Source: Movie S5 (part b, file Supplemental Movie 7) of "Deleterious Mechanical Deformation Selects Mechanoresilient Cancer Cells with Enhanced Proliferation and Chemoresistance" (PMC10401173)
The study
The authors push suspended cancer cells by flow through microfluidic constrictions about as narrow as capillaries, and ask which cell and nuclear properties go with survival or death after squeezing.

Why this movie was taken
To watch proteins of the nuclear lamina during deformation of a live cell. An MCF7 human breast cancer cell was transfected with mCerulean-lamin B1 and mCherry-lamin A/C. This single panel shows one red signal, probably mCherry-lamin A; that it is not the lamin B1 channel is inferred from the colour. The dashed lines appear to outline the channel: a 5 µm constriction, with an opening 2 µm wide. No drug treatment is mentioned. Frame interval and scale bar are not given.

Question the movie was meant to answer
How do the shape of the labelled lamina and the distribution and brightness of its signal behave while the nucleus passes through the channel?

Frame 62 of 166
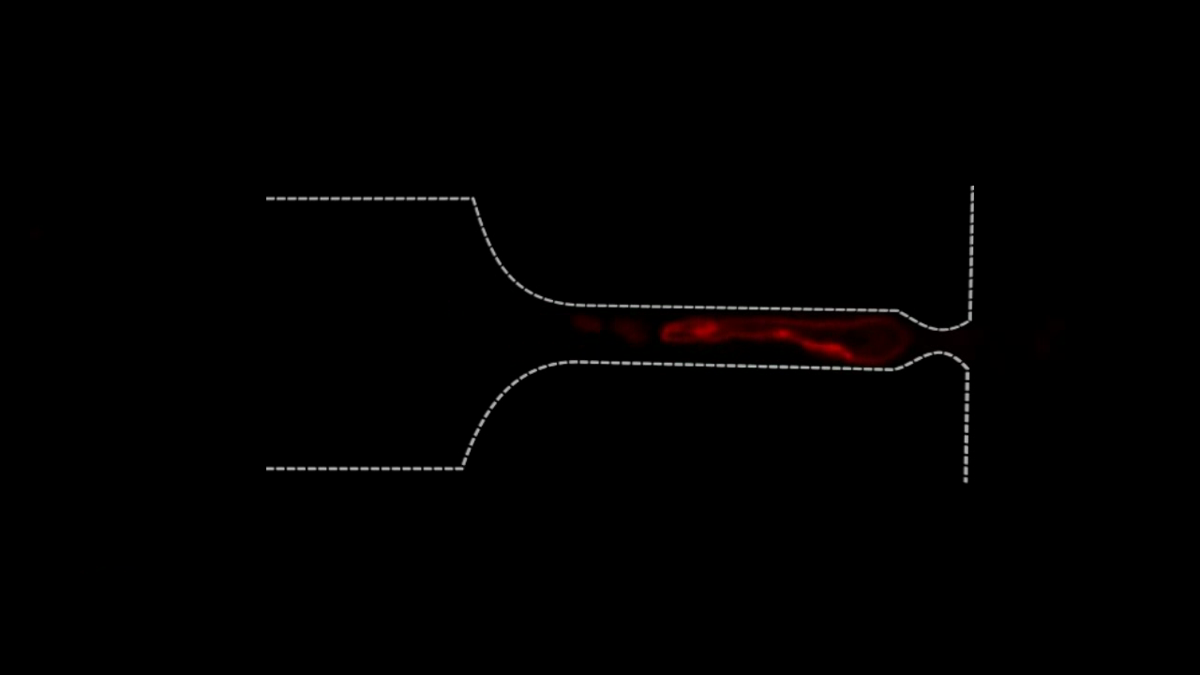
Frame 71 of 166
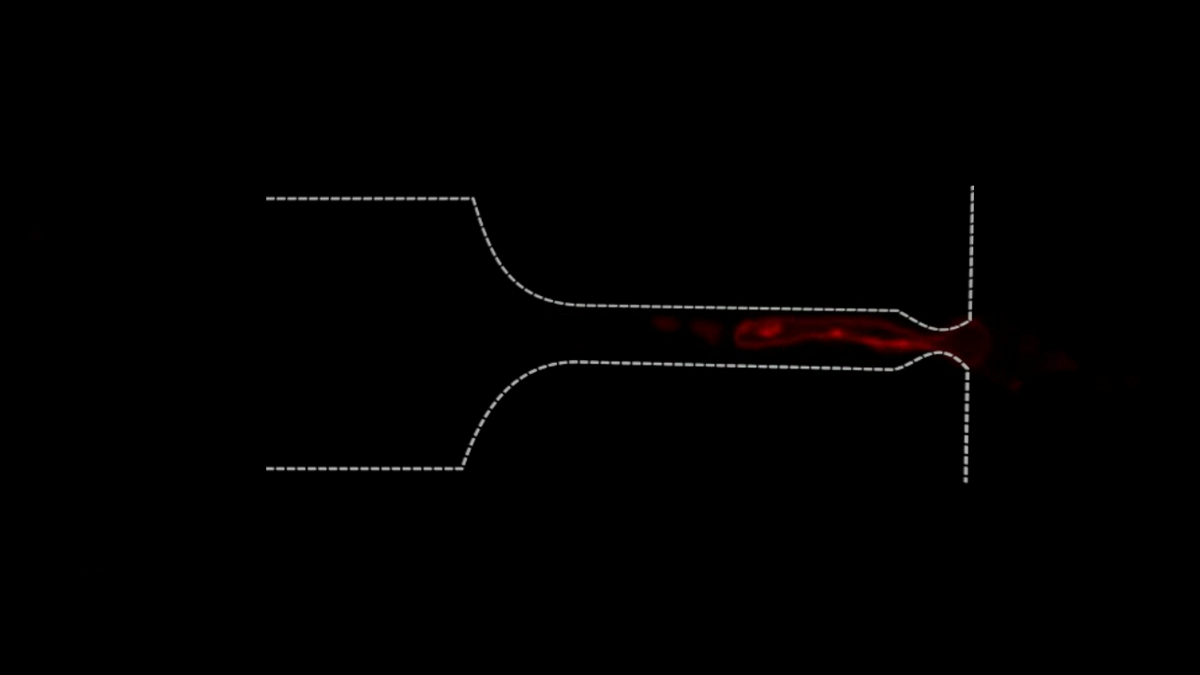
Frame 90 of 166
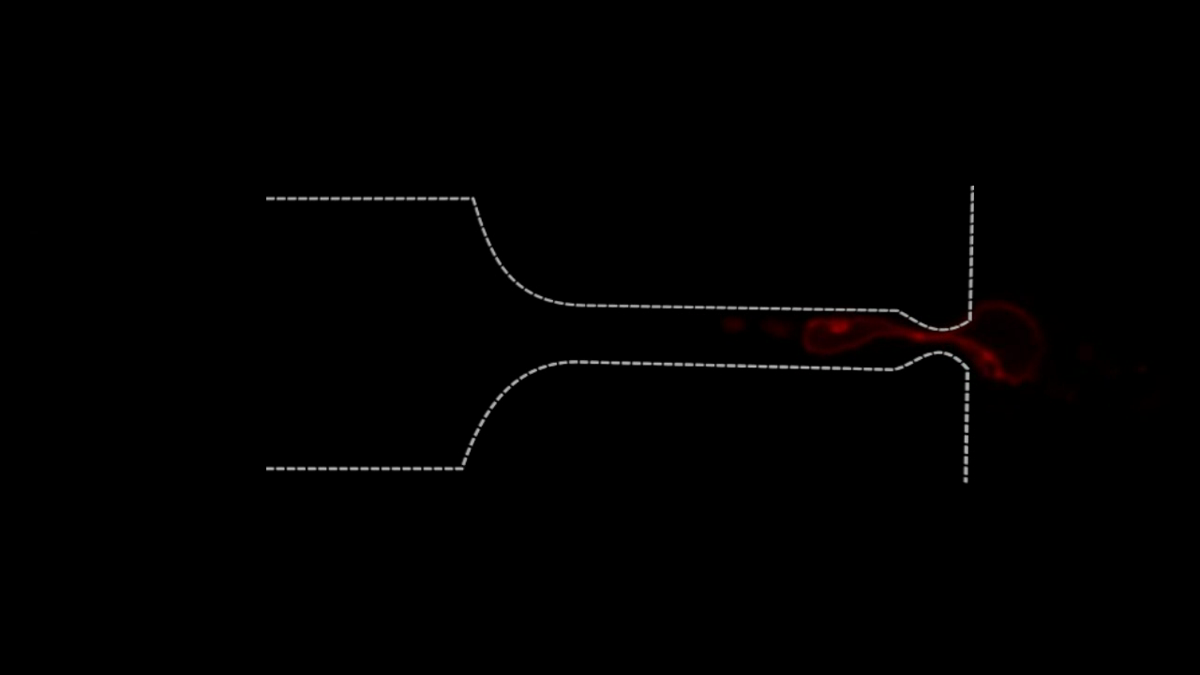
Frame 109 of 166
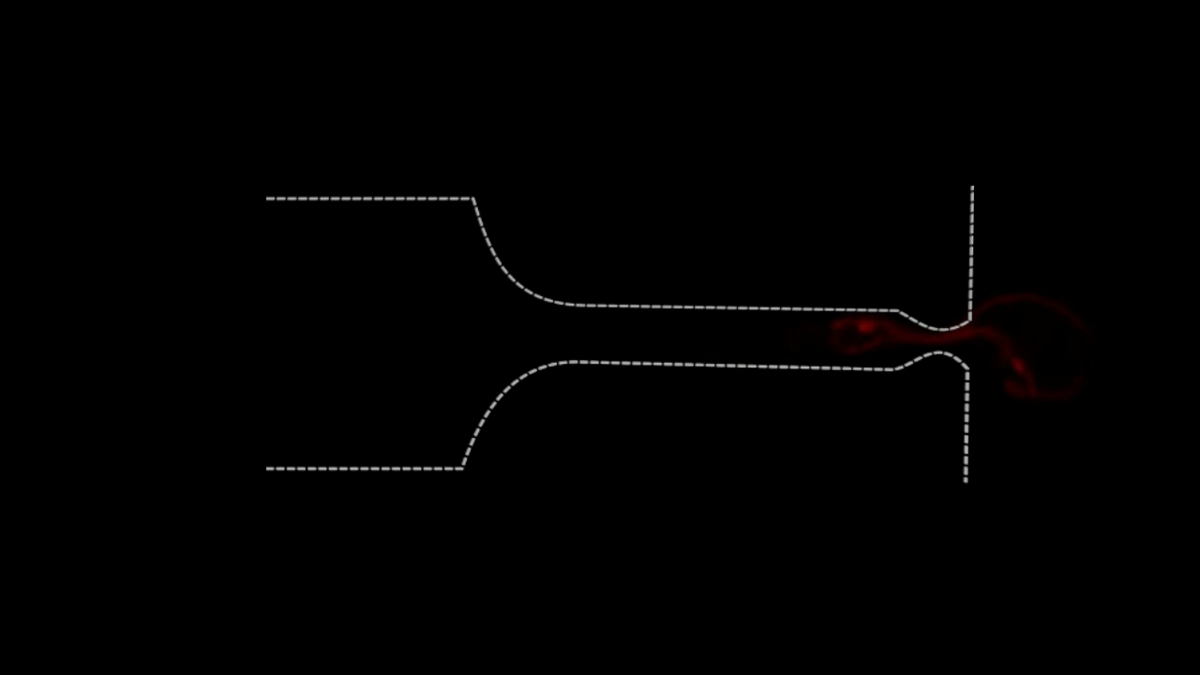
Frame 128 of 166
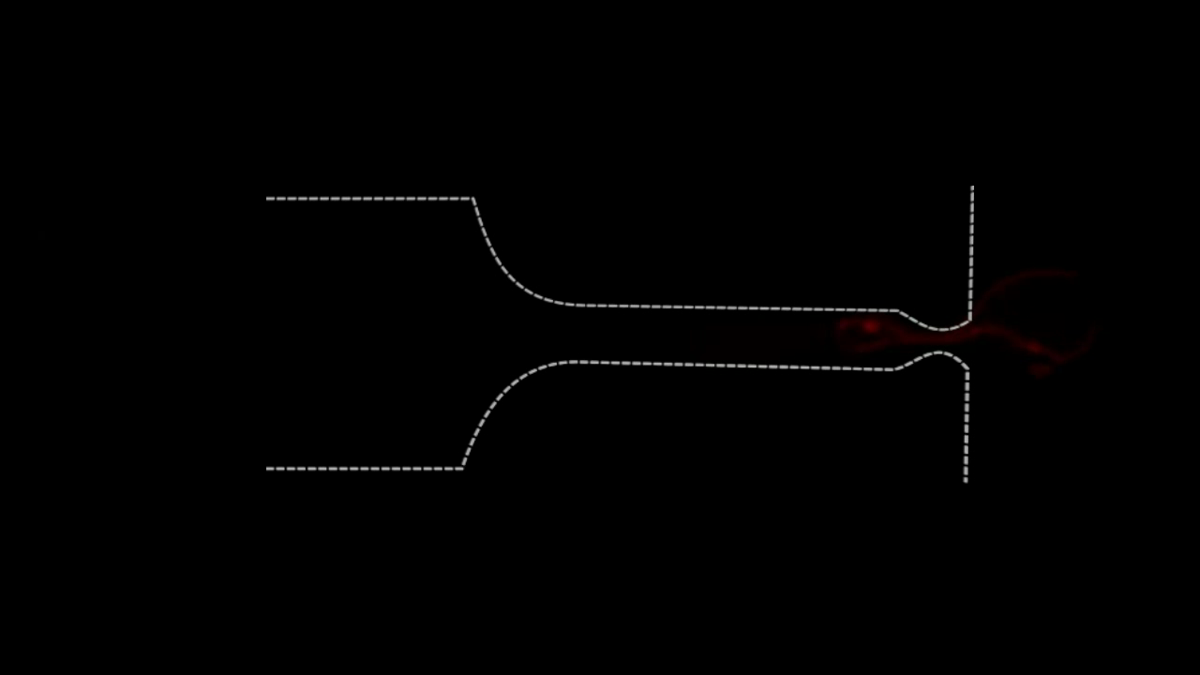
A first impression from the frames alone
The lamina opens at the front of the unconfined bulb after the throat, not inside the constriction. Seen: the bulb's rim is a closed thin arc at about frames 78-91, fades at its leading face around 95-101, and is then missing between an upper arc and a lower end that stay visible. The gap lies where the wall gives no support and the rim was already thinnest. The notes report the same gap in the lamin B1 recording, so bleaching of one label cannot explain it. Inference: pressure from upstream may load the unsupported front like a balloon, so the exit rather than the squeeze is where the lamina fails. Dilution of lamin at a pulled nuclear tip is known from pipette work (cited in the notes). Membrane rupture is not shown.

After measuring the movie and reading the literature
Nuclear shell opens at its front after squeezing
In one cancer cell nucleus pushed out of a 2-micrometre opening, a gap appeared in both labelled proteins of the nuclear shell at the front of the emerging bulge; the authors already show and arrow this gap as a rupture.

What this cannot show comes first. There is no z-stack, membrane marker, leakage marker or DNA signal for this nucleus, and no second nucleus that got past the throat. Cause and membrane rupture are untested, and the one other lamin-labelled nucleus does not support a rule that the exit is where lamina fails.

When flow pushes this MCF7 nucleus out of the 2 µm throat, the escaped part swells into a bulb while the rest is still held behind. The first reader saw the bulb's lamin rim open at its front, and that is correct. In lamin A/C a gap opens at frame 100, from 24° to about 40° by frame 108, with no more signal than the bulb interior. It briefly measures narrower (24° at frame 112). The red label fades tenfold and its background is clipped, so red alone would be weak evidence. The lamin B1 recording of the same nucleus is stronger: total signal is rising, for reasons unknown, yet the weakest front point falls from 0.17-0.27 of the upper arc at frames 90-95 to 0.04 at 99-100 and zero later, over 26° widening to 38°. The upper arc also dims in one of two measurements, but much less.

One measurement goes against a simple closed-then-open story. By the same rule, lamin B1 was already weak at the front as it emerged (0.09-0.16, 12-20° wide, frames 76-84). The exit may only finish a failure prepared earlier. A balloon-like load on the unsupported front is reasonable but untested; pipette work shows lamins diluting at the leading tip of rapidly pulled nuclei, with rupture in narrow pipettes (PMC8928808), which predicts the same site with no special role for the exit.

'Exit rather than squeeze' is 1 of 2 nuclei. The throat is still squeezing the neck when this front opens, and in Movie S4 the lamin-bounded tip reaches only the throat entrance, where the authors place their rupture arrow, with DNA running through.

The paper already reports the event: lamin B1 was intact before being forced to rupture in a 2 µm constriction, and Fig S4f shows this nucleus with red arrows on the front of the bulb. What is left is small: the arrowed site lies beyond the throat and was weak beforehand. None of my searches turned up a comparison of abrupt and gradual exits, but they cover only open-access titles and abstracts. The finding is real, already shown by the authors, and of modest interest.

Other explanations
1. Bleaching plus black clipping: matters for red (tenfold loss) but green total rises while its gap opens. About 3% as the whole explanation.
2. Rim out of the confocal plane: would hit both channels alike; arcs stay sharp to their ends, but there is no z-data. About 7%.
3. Dilution below detection without a tear: lamin B1 already weak at the pole at frames 76-84; curvature dilution at tips is published. Free swinging ends argue for a tear. About 25%. Under either account a lamin-free membrane may still bridge the gap; not tested.
4. Weak spot made in the channel or throat, only completed at the exit: the weak pole on emergence supports it. About 40% as a contributor, compatible with the main account.
5. Failure at the exit as a general rule: 1 of 2 lamin-labelled nuclei; in Movie S4 / Fig S4e the arrowed rupture is at the tip, at the throat entrance, with DNA passing through.

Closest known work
PMC10401173 (source, opened in passages): same nucleus, same gap, arrowed as rupture; does not discuss exit versus throat.
PMC8928808 (nearest other paper; opened, pipette passages): detached cells pulled into pipettes; lamin B1 dilutes at once at the leading tip, lamin A above a critical rate, nuclei rupture in narrow pipettes. Same: leading pole, both lamins, rapid forced extension. Differs: pulled into a pipette, not pushed out of a throat. Left as new: only the position beyond an abrupt exit, in one nucleus.
PMC11208511 (opened, passages): flow-driven breast cells rupture nuclei (NLS-GFP) while transiting 5 µm constrictions; no exit-front lamin gap in passages read.
PMC4833568: tried, not in the open collection; not used.
PMC4796365 (search abstract only): lamina disruption in dendritic cells crossing constrictions.

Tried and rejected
Whole-frame intensity as evidence of opening: rejected, red fades throughout and background is clipped. Automatic bulb fit in red failed at frames 78-82 and at 76-80 and 84; a check crashed; those values discarded. Gain change in green could not be tested since far background is exactly zero, so the green rise stays unexplained. Channel haze as proof of leakage: rejected, no leakage marker. Counting S5a as a replicate: rejected, same nucleus. Frame-to-second conversion was not measured.

